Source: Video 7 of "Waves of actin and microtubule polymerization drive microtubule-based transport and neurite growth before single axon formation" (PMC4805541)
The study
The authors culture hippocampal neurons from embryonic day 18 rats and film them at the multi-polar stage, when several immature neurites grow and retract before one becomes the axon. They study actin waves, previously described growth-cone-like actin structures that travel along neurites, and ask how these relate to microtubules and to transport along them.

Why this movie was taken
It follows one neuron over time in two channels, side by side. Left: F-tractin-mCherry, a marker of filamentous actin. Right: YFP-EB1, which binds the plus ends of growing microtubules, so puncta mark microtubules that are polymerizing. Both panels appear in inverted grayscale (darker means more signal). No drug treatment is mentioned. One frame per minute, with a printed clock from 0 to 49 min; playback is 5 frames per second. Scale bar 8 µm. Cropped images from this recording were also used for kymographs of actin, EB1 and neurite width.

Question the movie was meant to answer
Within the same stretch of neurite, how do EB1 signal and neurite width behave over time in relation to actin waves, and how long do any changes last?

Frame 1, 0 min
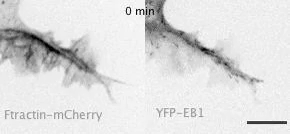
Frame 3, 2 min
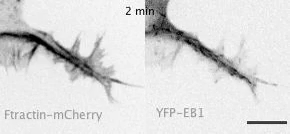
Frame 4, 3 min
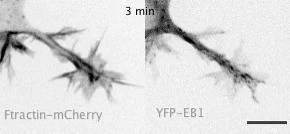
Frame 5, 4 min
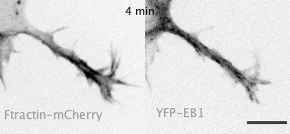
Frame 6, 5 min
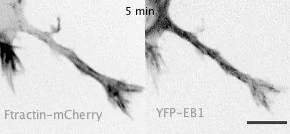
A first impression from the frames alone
A pinned shoulder on the proximal shaft survives every wave and keeps producing spikes. Frames: a small angular shoulder sits at nearly the same place on the proximal shaft at 4, 8-9, 14, 16, 22-26, 33, 36, 39-42 and 49 min, although veils, widening and slimming pass through it. It usually carries little F-actin. The 3-5 min hooked spike, a short spike at 9 min and a spike at 14 min arise from it or very near it. Earlier notes mention only the low bump at 6 min. Inference: this may be a lasting substrate adhesion or cortical mark that resists narrowing and acts as local memory between waves. A fixed feature of the coating is also possible.

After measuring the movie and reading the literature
Corners on a neurite's edge outlast passing waves
In one young neuron, four small corners on the edges of a branch keep their place along it, to within about half a micrometre, for 50 minutes while actin waves pass, but tests do not show that these corners resist widening better than the rest of the edge or that they produce extra spikes.

Two parts of the first reader's idea did not hold up. Spikes are not significantly more frequent at the corners, and the corners are not reliably stiller than the rest of the margin. A third part, adhesion, cannot be tested here because no adhesion marker was filmed.

What is there is simpler. A small shoulder on the far margin of the shaft stays at 5.5 µm along my axis for 50 minutes, with a spread of about 0.3 µm in both actin and EB1, no net drift, and stage movement of at most 0.3 µm. It is already visible in the early frames. It is not special: all four corners that I measured on this one neurite, two per margin, keep their place along the shaft to within 0.3-0.6 µm. Actin waves run diagonally through the same plots, so movement would have been seen. In a second neuron, Video 8, corners also stand through waves, although two sit at bends of the neurite. Two other movies were too coarse.

Does the corner hold the edge while the rest swells? After the third wave the EB1 margin at the shoulder shifted by at most 0.05 µm while the edge beyond it shifted by 0.35-0.40 µm. But an uncornered stretch nearer the cell body was about as still, and in none of the three waves was the difference significant. In the actin channel the upper corners moved as much as chance predicts, and the shoulder's margin shifted 0.9 µm in the first wave. In Video 8 the lower corners were stiller (p about 0.03) and the upper ones were not. With two or three corners per side these tests are weak both ways.

Spikes do leave the shoulder or its surroundings in frames 4-6, 10, 15 and 32. The next corner along gave 11 detected spikes against 3, by a detector that missed some obvious ones.

The source paper's Figure 9c plots width from this movie and shows standing bands near 5.5 and 11 µm that match the two upper corners; the passages retrieved do not discuss them. The nearest paper I opened reports actin activity recurring at the same sites in neurites over minutes. What remains is a modest description: the outline of a neurite keeps fixed landmarks through waves, most simply attachments or kinks. Cause and function are untested.

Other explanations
1. Fixed bend of the microtubule bundle, with corners on outer sides: corners alternate sides and Video 8 corners lie partly at bends. Against: pointed tip of the shoulder. 0.2.
2. Patchy coating versus cell-made adhesion: inseparable here (coating poly-lysine with or without laminin); both fall in the leading explanation.
3. Leftover base of an earlier filopodium or branch: pointed and bore the frame 4-6 spike, but present from the early frames, so origin unseen. 0.15.
4. Drift, compression or threshold artefact: same in both channels, drift at most 0.3 µm. 0.03.
5. Spike-generating mark: enrichment not significant; a neighbouring corner has more spikes. 0.07.

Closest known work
Nearest opened: PMC12457675 (passages): actin activity in neurites recurs at the same places, more on flat than ridged substrates, described as spatial memory. Same: recurring local sites. Differs: actin tracks every 2 s for 5-10 min; no margin corners. What is left as new: only that outline corners keep their place through waves for about 40-50 min, in two neurites.
PMC4805541 (source, passages and figures): plots the width bands without discussing them.
PMC4167701 (abstract text): filopodia shaft adhesions mature with lamellipodium cycles in fibroblasts.
PMC5372798 (passages): imposed neurite width sets wave interval.
PMC5741660 (passages): wave structure and myosin IIB; no fixed margin points in the passages.
PMC10482382: search opening only. PMC2845293: not available.

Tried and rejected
My first version said corners resist width change; the added test did not bear this out across waves or channels, so it is withdrawn as a claim. Spike hot spot: not significant. A single special shoulder: rejected, four corners keep their place. Veils stopping at corners: confounded by the fence geometry. First Video 8 analysis traced the printed label and was replaced. Weak point of all permutation tests: only two or three corners per side, so low power; corners were also chosen from the same outlines.

